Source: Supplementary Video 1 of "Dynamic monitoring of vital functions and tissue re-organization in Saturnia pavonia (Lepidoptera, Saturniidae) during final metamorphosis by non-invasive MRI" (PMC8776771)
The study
The authors use high-resolution MRI at 9.4 T to follow living, intact Emperor Moth pupae of both sexes, removed from their cocoons, over the last days before the adult emerges.

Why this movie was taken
Daily still scans take minutes each and cannot show how internal structures behave over shorter times, so the same plane was imaged repeatedly. This is a male pupa in a coronal section, held upright and wrapped in foam rubber; its exact day before emergence is not given. There is one greyscale panel and no dye or label: tissue rich in water or fat is bright, and air gives no signal and is black. In the paper's coronal views the flight muscles lie in the thorax, the air sacs lie laterally in the abdomen, and the gut is in the abdomen. Slice thickness 0.75 mm, nominal field of view 32 × 16 mm; 60 frames over 1 h, about 1 min each. No clock or scale bar is printed.

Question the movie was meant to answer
Does anything inside the pupa, or its outer surface, change in shape, size or position over an hour, and if so where, when and how often?

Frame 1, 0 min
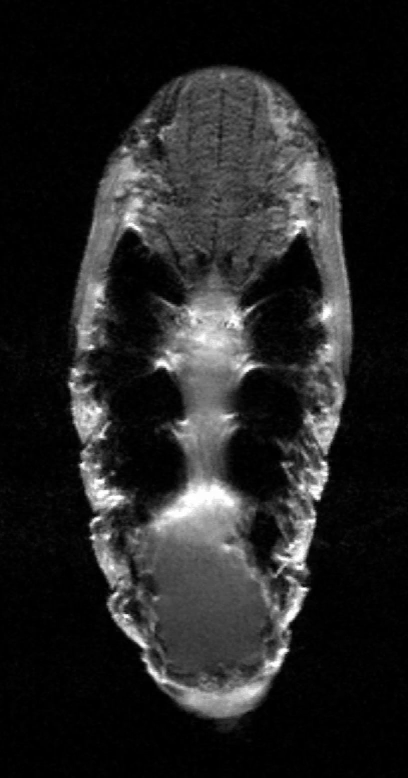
This is a nearly complete male moth still enclosed in its pupal cuticle. Flight muscle fills the thorax as lengthwise bundles split by a dark midline, and its organised form fits late adult development. Behind it, paired air sacs, expanded parts of the tracheal system, flank the abdomen and give no signal because they hold gas. Between them runs a bright, water-rich column, probably gut with surrounding haemolymph. It widens under a very bright cap into a large, uniform sac in the hind abdomen, probably the rectal sac storing meconium, the waste a moth voids after emerging; in late tobacco hornworm pupae this sac nearly fills the dorsal half of the abdomen (PMC4900654). The patchy bright tissue under the body wall is probably fat body and segmental muscle.

In insects generally, haemolymph and air sacs share a nearly fixed volume, so abdominal contraction or shifting haemolymph can compress some sacs while others expand. In hornworm pupae, MRI has caught air sacs compressing and refilling within seconds, and peristalsis of the gut (PMC3061581); resting adult moths reverse their heartbeat periodically (PMC11418177). The hour of imaging asks whether this animal does anything similar, though at a minute per frame single heartbeats will be averaged out.

At this moment the sacs are well inflated and roughly paired, except near the hind sac, which leans to one side and leaves unequal gas spaces beside it. One frame cannot show whether that asymmetry is fixed anatomy or a passing posture.

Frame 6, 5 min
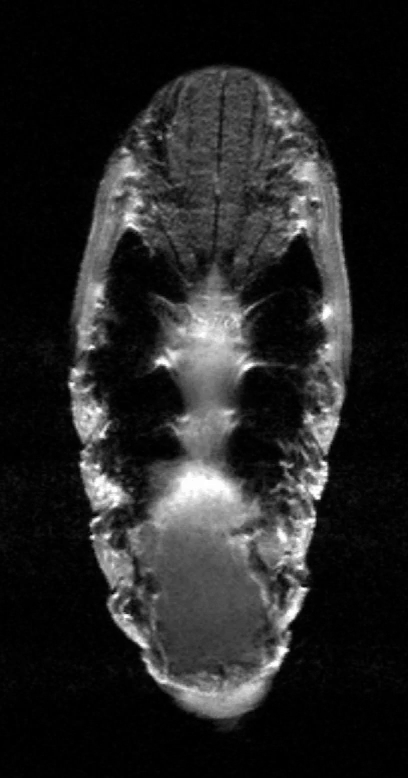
The abdomen holds still for about three minutes, then shifts its contents quickly. At 4 min soft tissue or haemolymph begins to fill the gas space beside the hind sac, and by 5 min that space is almost gone. The bright cap has moved roughly 1 mm toward the head and become a more symmetrical dome, shortening the hindmost large air sacs. The asymmetry noted at the start was therefore at least partly a passing posture.

The thorax changes too: dark clefts between the flight-muscle bundles sharpen, especially at the midline, and bright tissue at their front margin recedes. Because the body outline barely changes, haemolymph probably moved backward, compressing abdominal sacs while thoracic air spaces expanded. A heartbeat reversal or abdominal muscle contraction could drive this, but neither is visible. Tissue sliding through the imaged plane could also explain part of it, and one slice cannot show whether gas left through the spiracles.

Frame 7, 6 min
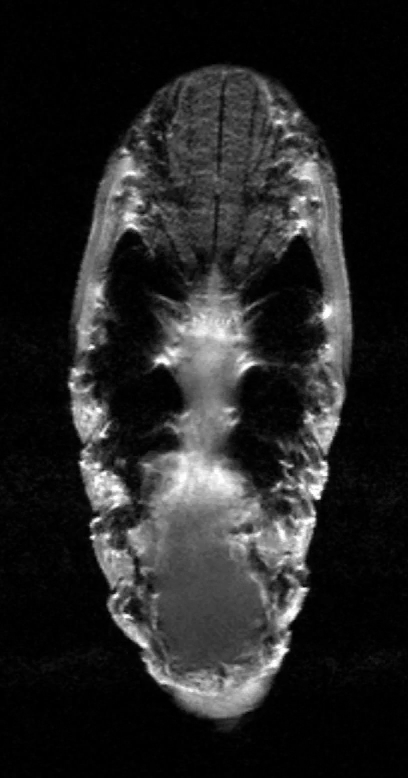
The abdominal contents are still shifting, but the movement is now uneven from side to side. The hind sac pushes further toward the head: its uniform contents reach almost 1 mm further forward, while the bright cap thins, dims and spreads into a broad, lopsided shoulder. That shoulder takes space from the hind air sac on one side, which is now less than half its resting area; its partner also shrinks, though less. The symmetrical dome at 5 min was therefore a passing stage, perhaps partly blurred by movement during the scan.

The rear end of the sac moves too. Bright tissue or haemolymph thickens between it and the tail, lifting the sac's floor by another 0.2-0.5 mm, so contents are displaced from behind as well as extended in front. Bordering tissue also presses inward on the sac's front. Together these favour squeezing by pressure in the surrounding haemolymph, although the sac's own wall muscle could contribute. The cap may be fluid or soft tissue being displaced, although tissue moving through the slice could also change its brightness. The flight-muscle clefts stay open and the pupal outline holds, which still favours internal redistribution over a change in body shape.

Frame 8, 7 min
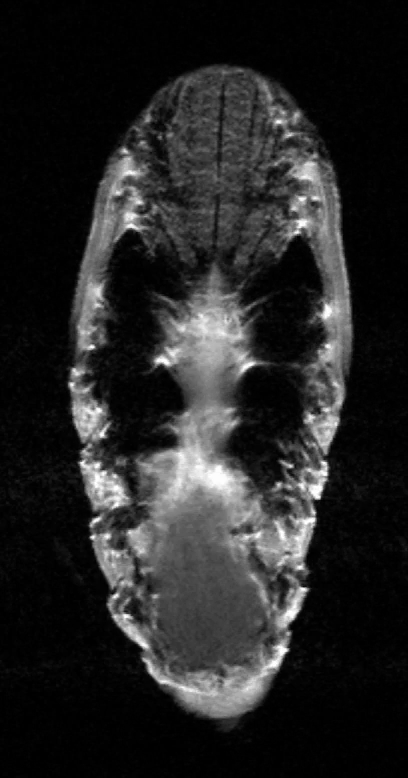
The hind sac is still extending toward the head, and its front changes from a broad, flat edge to a taper under the cap. Its uniform contents advance by roughly another 0.3-0.5 mm along the midline, while its rear end, raised during the previous minute, and its side walls now stay almost in place. At this stage the sac is therefore lengthening at the front rather than sliding forward as a whole. Since it does not narrow noticeably behind, the added contents probably enter the slice from above or below it, perhaps squeezed by the sac's own wall muscle or by surrounding haemolymph.

The cap is pushed aside into an arch. Its brightest part lies to one side, while the opposite shoulder, now sharp-edged, looks like a separate fold of gut or fat body against the hind air sac. Bright oblique strands crossing the column just ahead suggest the gut is twisting or folding, though tissue may simply be tilting through the plane.

The larger front air sacs, thorax and outline barely change, so the activity is now concentrated in the mid-abdomen.

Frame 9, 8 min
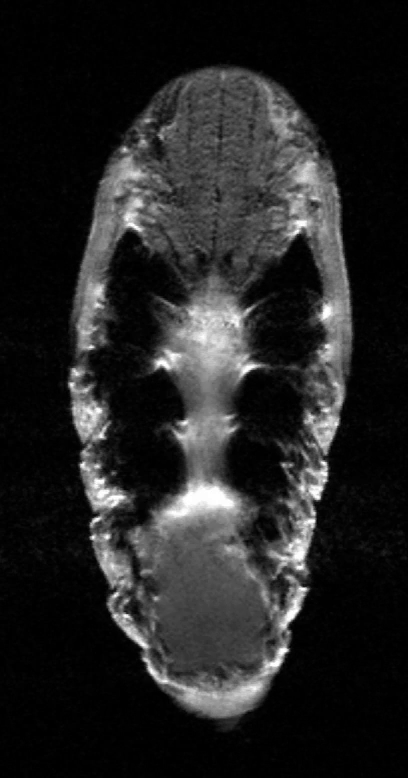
The abdomen reverses its displacement within about one minute, after the shift had built up over several. The front of the hind sac falls back toward the tail by roughly 0.7-0.9 mm, its floor settles back toward the tail as the bright layer behind it thins, and the cap re-forms as a compact bright band across it. The shoulder tissue leaves the hind air sacs, which reinflate fully into smooth, nearly paired spaces, and the column between them slims to a clear waist. Gas also reopens beside the sac on one side, almost to its starting size.

In the same minute the flight-muscle clefts narrow and bright tissue returns around the front of the thorax. This opposite change at both ends strengthens the case for haemolymph moving backward and now returning forward, probably as a contraction relaxes or the heartbeat reverses again; the frames cannot separate these. The outline stays nearly fixed.

The oblique strands I read at 7 min as gut twisting are replaced by short paired projections, probably tissue at the boundaries between air sacs, so any distortion was temporary. The sac's front has not yet returned all the way, unlike the cap and air sacs.

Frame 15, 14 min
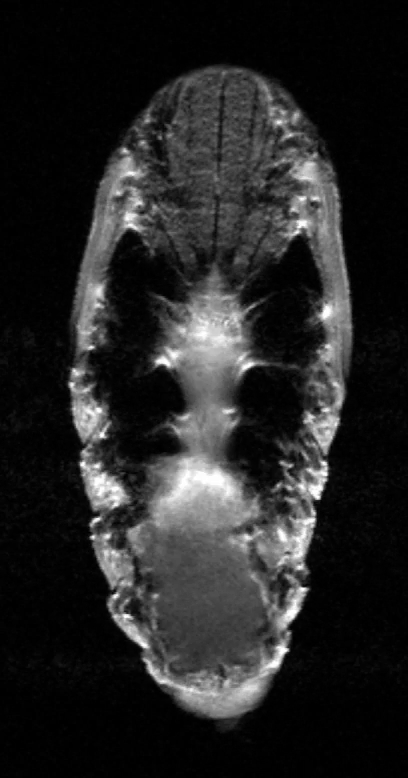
The moth starts a second bout of the same internal shift, after a rest of about five minutes. Until 12 min the abdomen stays relaxed, with its hind air sacs full, the hind sac's front finishing its return, and gas reopening further beside the sac. That gas pocket narrows slightly at 13 min, then by 14 min tissue or haemolymph has filled it and the bright cap has risen about 1 mm toward the head as a dome. The hind air sacs shorten, one more than its partner, while the front ones hold.

Flight-muscle clefts open again and bright tissue thins around the front of the thorax, beginning faintly in the same 13 min scan as the pocket, so both ends move together. This repeated coupling, about nine to ten minutes after the first, suggests a recurring haemolymph shift, probably driven by heartbeat reversal or abdominal pumping.

The layer behind the hind sac thickens again and lifts its floor by about 0.3-0.5 mm, while its dark contents advance about half a millimetre, less than the cap. Brighter material fills the gap between contents and cap; it may be inflowing haemolymph, displaced tissue or motion blur. The sac is thus being displaced from the start, but its tapered front has not yet formed.

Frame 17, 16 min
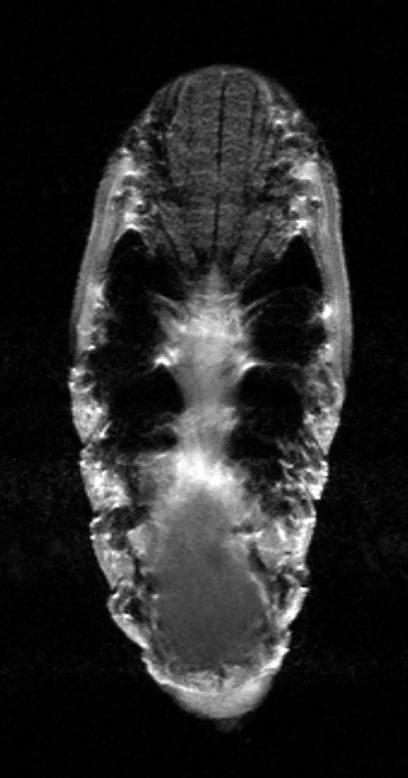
The second bout now reaches the phase in which the hind sac lengthens, in the same order as the first: the cap rises, then the sac's contents follow about one minute later. Its uniform contents spread into the brighter zone under the cap at 15 min, already close to their full advance, and by 16 min form a tapered front about 1 mm further toward the head than at 14 min. The sac's floor stays lifted over the thickened bright layer behind it. This supports lengthening as a later consequence, probably of pressure from surrounding haemolymph or contraction of the sac wall. The intermediate brightness at 15 min could be contents entering the slice from above or below.

The cap becomes a bright wedge, and a shoulder of tissue, sharp-edged at 15 min, again presses on one hind air sac. By 16 min tissue encroaches on its partner too, and the paired projections ahead blur into a streaked, wider column, so pressure or displacement reaches forward along the gut. Flight-muscle clefts stay open and the outline holds, so haemolymph has probably not yet returned forward.

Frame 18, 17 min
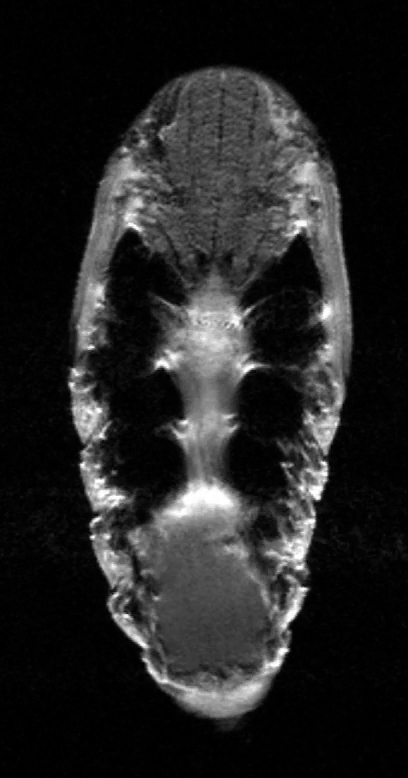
The moth ends its second bout as it ended the first: the displacement built up over about three minutes is undone within one. The hind sac's front falls back toward the tail by nearly 1 mm, changing from a taper to a broad edge, while its floor settles back as the bright layer behind it thins, and the cap gathers again into a compact bright band. The shoulder tissue withdraws, the hind air sacs reinflate on both sides, and the column between them slims, with its paired projections restored. The disruption at 16 min was therefore reversible displacement.

Flight-muscle clefts narrow and bright tissue returns around the front of the thorax, so haemolymph has probably flowed forward again. Two returns about nine minutes apart suggest a regulated cycle, and the quick recovery would fit muscle relaxation with elastic recoil, though a heartbeat reversal remains possible. Gas beside the hind sac has reopened only partly, with hazy borders, and the sac's front is still short of its resting place, so that region may still be settling.

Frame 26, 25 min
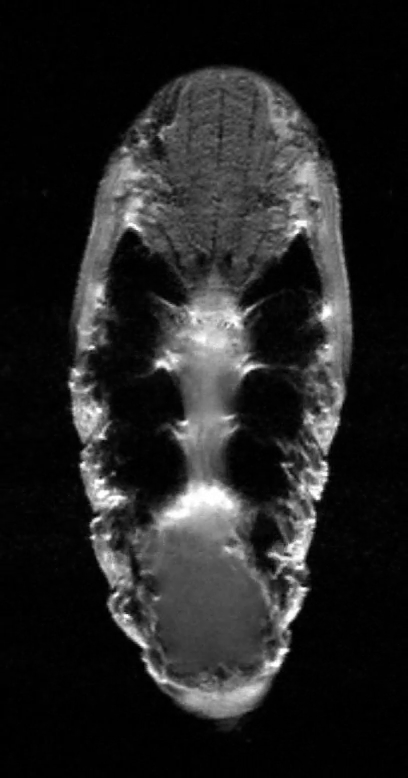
The moth spends most of this interval at rest, interrupted by one short, incomplete shift. By 18 min the gas pocket beside the hind sac has reopened with clear edges, so the haze at 17 min was unfinished recovery, and the abdomen then holds still through 21 min. At 22 min tissue or haemolymph fills about two thirds of the pocket again, the cap and the front of the hind sac shift 0.3-0.4 mm toward the head, and each hind air sac loses a little over a tenth of its area. In the thorax the midline cleft darkens slightly while bright tissue around the front thins. The air sacs and cap recover by 23 min; the pocket follows by 24 min, and the relaxed state persists at 25 min.

This looks like the opening phase of a bout that stopped early: the hind sac never forms its long taper and the gut column barely changes. The haemolymph shift can therefore occur without full sac lengthening, supporting lengthening as a later step. Onsets near 4, 13 and 22 min suggest a roughly nine-minute rhythm of variable strength, probably a recurring heartbeat reversal or abdominal pumping command, though three onsets are few and a single scan catches this one.

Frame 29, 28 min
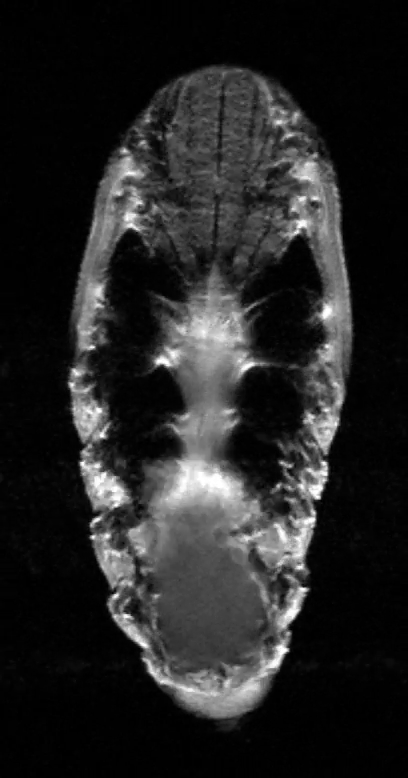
The moth begins another full bout after about three quiet minutes, and this one develops faster than the earlier ones. Through 26 min the abdomen is relaxed. At 27 min the gas pocket beside the hind sac narrows, and by 28 min soft tissue or haemolymph has replaced most of it, the cap has risen about 1 mm toward the head, and a shoulder of tissue has entered one hind air sac. The hind sac's contents already taper forward at this point, having advanced almost 1 mm, so lengthening follows more closely than the roughly one-minute delay I described before.

Bright material also appears on both flanks of the sac's front and thickens behind its rear end, lifting the sac's floor by about 0.3-0.6 mm. This favours haemolymph pressing on the sac from outside, although wall contraction remains possible. Flight-muscle clefts open at the same time, again consistent with backward haemolymph flow.

This onset comes only five minutes after the incomplete shift, so the nine-minute rhythm I suggested is not strict; the aborted bout may have been followed by an early retry.

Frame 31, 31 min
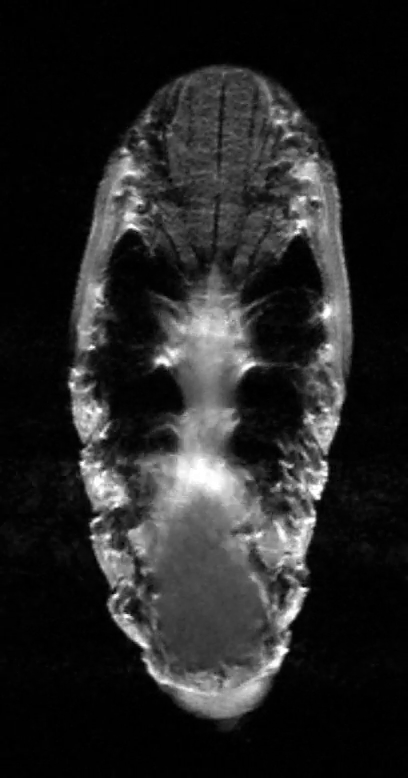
The third bout is holding near its peak, with the hind sac lengthened much as it was at 16 min. At 29 min the cap splits into two bright arms around a hazy zone, while the shoulder in one hind air sac becomes sharp-edged, like a fold of gut or fat body. By 31 min the sac's uniform contents stand out as a clear midline taper under a reunited, wedge-shaped cap. The front gains only another 0.1-0.3 mm, so most of the lengthening had already happened by 28 min and the taper has since become sharper rather than much longer. The sac's floor stays lifted over the bright layer behind it.

Tissue also encroaches on the partner air sac, and the paired projections ahead smear, so displacement again spreads forward along the column, with some motion during the scan. The hind air sacs go on shrinking slowly after the fast change at onset. The front air sacs and outline hold, and the flight-muscle clefts stay open, so haemolymph has probably not returned forward. Pressure from outside the sac and contraction of its wall remain indistinguishable.

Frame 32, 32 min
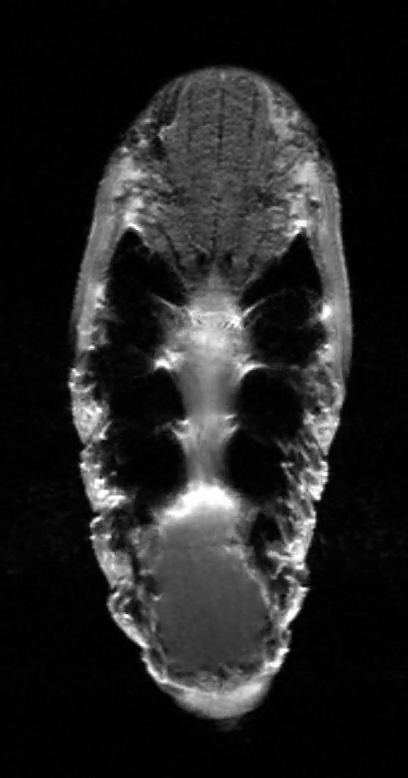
The moth ends its third full bout with the same fast reset: displacement that began about four to five minutes earlier is undone within one. The hind sac's tapered front falls back roughly 0.8 mm toward the tail and broadens, its floor settles back 0.3-0.5 mm, and the cap gathers into a compact bright band. Tissue leaves both hind air sacs, which refill with gas, and the column between them slims to a waist with its paired projections sharp again. The smearing at 31 min was therefore temporary displacement and motion.

Flight-muscle clefts fade and bright tissue returns around the front of the thorax, so haemolymph has probably moved forward again. All three full bouts share a profile: the first large step takes about a minute and does roughly half or more of the displacement, the rest creeps in over one to three minutes, and the release is complete in a single step. That would fit contraction or pressure that is sustained and then suddenly released, though a heartbeat reversal could also do this. The gas pocket beside the hind sac has nearly reopened but is still closing the gap, as at 17 min, suggesting it recovers last. Full bouts last about four to five minutes, so their duration varies less than the gaps between them.

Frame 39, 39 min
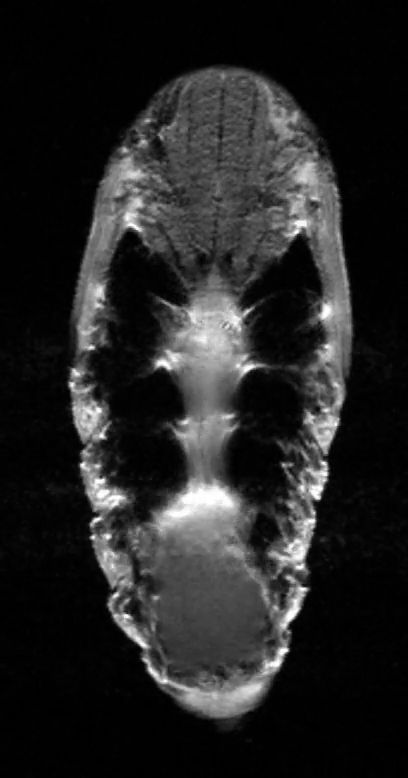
The moth rests for about six minutes after the third bout, its longest quiet spell since the second, then shows what is probably the start of another haemolymph shift. The gas pocket beside the hind sac finishes opening over the first few minutes of rest, supporting my suggestion that it recovers last. Through 38 min the hind air sacs stay full, the gut column keeps its slim waist and the cap stays compact.

At 39 min the pocket shrinks and its borders blur, while a brighter zone widens under the cap at the front of the hind sac. The midline cleft in the flight muscle darkens slightly. Haemolymph or soft tissue has probably begun to move backward, although blur within one scan could exaggerate this. The cap has not clearly advanced, the sac has not lengthened, and the hind air sacs remain open, so this could still become a full bout or stop early as at 22 min. Coming about twelve minutes after the last onset, it again argues against a strict nine-minute rhythm.

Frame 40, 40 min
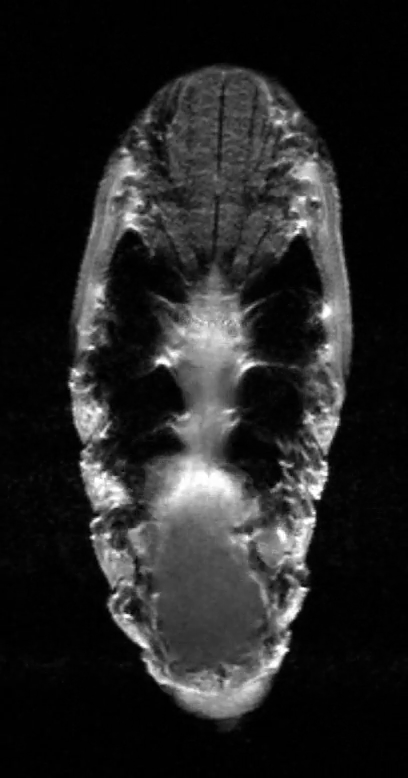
The moth commits to a fourth bout: the small shift at 39 min grows within a minute instead of fading, already exceeding the one that stopped early at 22 min. The cap rises about 1 mm toward the head as a broad dome, shortening both hind air sacs, with hazy tissue entering one of them, which loses about half its gas area in this single step. In the thorax, flight-muscle clefts open sharply and bright tissue thins around the front, again fitting backward haemolymph flow.

A rounded, distinct lobe now fills most of the gas pocket, with thin gas gaps beside it, and a smaller lobe sharpens on the opposite flank. These look like displaced fat body or gut folds, so the pocket is probably filled by soft tissue pushed along by pressure, not by free haemolymph alone.

The hind sac's contents narrow forward into the bright zone by about 1 mm, with a hazy front, while the bright layer behind the sac thickens and lifts its floor by 0.3-0.6 mm. As at 28 min, lengthening therefore comes almost with the onset.

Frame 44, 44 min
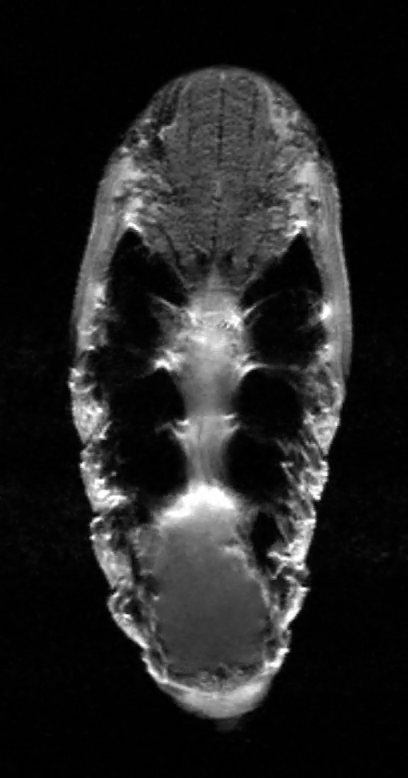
The moth completes its fourth bout and resets. By 41 min the cap splits into two arms around a hazy zone and the shoulder in one hind air sac becomes a sharp-edged fold. This arrangement holds through 42 min. The sac's contents reach as far forward as in the earlier bouts, within about 0.2 mm of their position at 31 min, but their front grades into the cap without the crisp midline edge seen at 16 and 31 min. The lengthening is therefore complete; only its outline differs, perhaps from fluid mixing or tissue slanting through the slice.

The scan at 43 min appears to catch the release and average both states: ghostly tissue overlies both hind air sacs while the cap is already compact and the flight-muscle clefts are fading. By 44 min the air sacs are full, the column slim, and bright tissue is back around the front of the thorax. Thorax and abdomen thus reset together within about a minute, as expected if haemolymph links them, although the trigger remains unseen.

The lobe leaves the gas pocket, which reopens almost completely, supporting its identity as displaced soft tissue.

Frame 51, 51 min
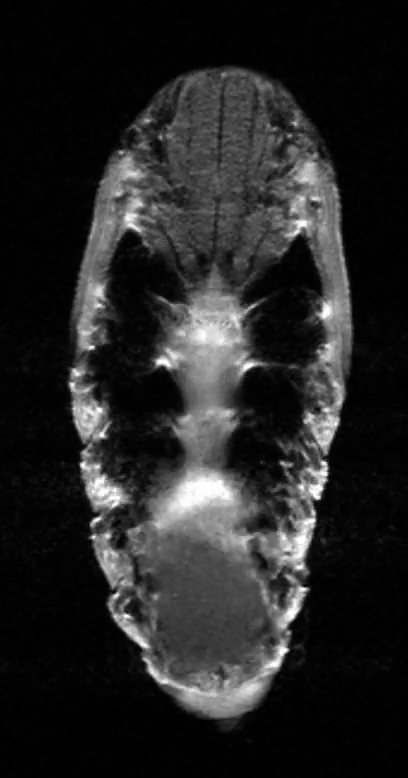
The moth rests for about five minutes, then begins a fifth bout with a change at the head end that earlier bouts did not show. Through 49 min the hind air sacs stay full and the gas pocket is open. At 50 min the pocket is still open, but signal already dims beside the front of the flight muscle on one side and just under the cuticle at the front tip. By 51 min the bright tissue on that side has given way to a dark, probably gas-filled space, darker than at any previous bout peak, and a small dark spot has appeared at the tip. The rest of the thorax has not moved, so gas has probably entered a space that held fluid, either an expanding air sac or the gap under the pupal cuticle; one slice cannot tell which.

Meanwhile displaced soft tissue fills much of the gas pocket, the cap rises as a hazy dome, both hind air sacs shorten, and flight-muscle clefts open, so haemolymph has probably moved backward again. Smeared projections along the column suggest movement during this scan. The sac's floor has lifted but its front has hardly advanced.

The brighter zone between cap and sac contents was already widening at 47-49 min, while everything else was still, so slow settling of the contents could explain it.

Full bouts have started nine to fourteen minutes apart, suggesting a recurring but loosely timed command.

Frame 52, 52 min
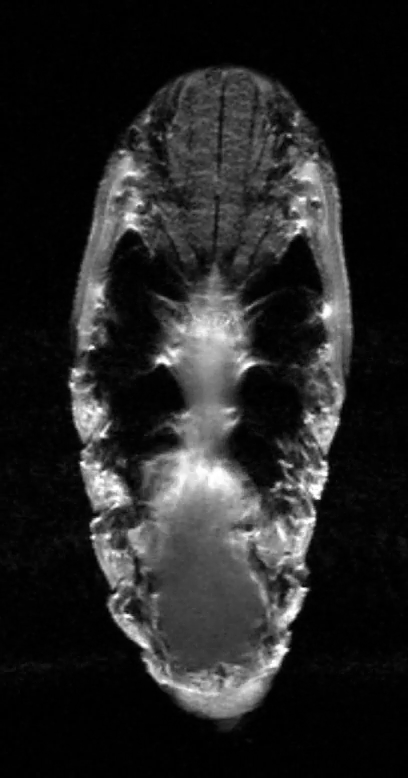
The fifth bout strengthens, and the hind sac lengthens. The cap's edge moves roughly 0.5 mm further toward the head at the midline, and more on the side of the shoulder, as it spreads into two arms around a hazy zone. The sac's contents grade into that zone as a blurred taper that has advanced about 1 mm in this minute and now reaches as far forward as at the peaks of earlier bouts, while its floor stays lifted.

A rounded lobe now fills most of the gas pocket, and a smaller one sharpens on the opposite flank, both much as at 40 min. Their return in the same places suggests fat body or gut folds that are anchored and pressed into the same positions each time, narrowing the front of the sac.

The displaced shoulder sharpens in one hind air sac, while its partner clears of haze and shows clean gas, so the 51 min haze there was partly motion. Flight-muscle clefts are more distinct, so haemolymph is probably still shifted backward. The new dark space beside the front of the flight muscle widens further, which fits gas expanding into room left by departing fluid.

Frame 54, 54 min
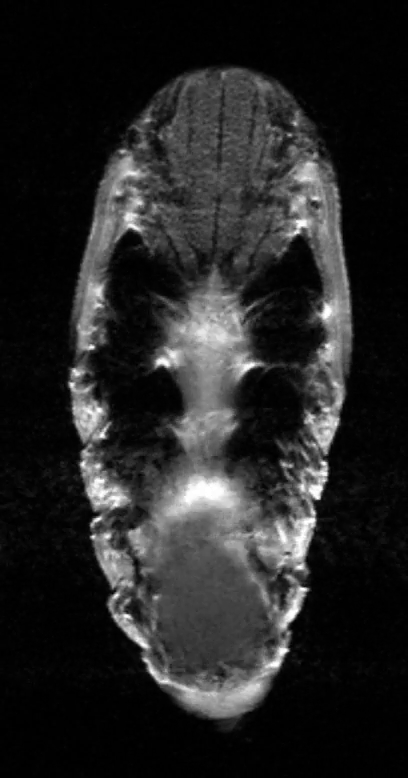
The moth carries its fifth bout to a peak, then begins the usual fast reset. At 53 min the shoulder in one hind air sac sharpens into an angular fold, and the cap's two arms extend as bright strands into the gut column, recalling the oblique strands at 7 min. The hind sac's contents reach their usual full advance, though with a blurred front like that of the fourth bout. The dark space beside the front of the flight muscle is largest now, about twice the size reached there at earlier peaks.

By 54 min the fold is gone and the cap has gathered into a compact band about 1 mm nearer the tail. Faint haze over both hind air sacs and a smeared column suggest that this scan averaged the displaced and returning states, as at 43 min. Flight-muscle clefts are fading but remain visible, and a soft lobe still occupies much of the gas pocket, so haemolymph return is probably under way, with the pocket again lagging. The dark space at the front of the thorax shrinks only partly. At about four minutes from the first change to release, this bout keeps the usual duration.

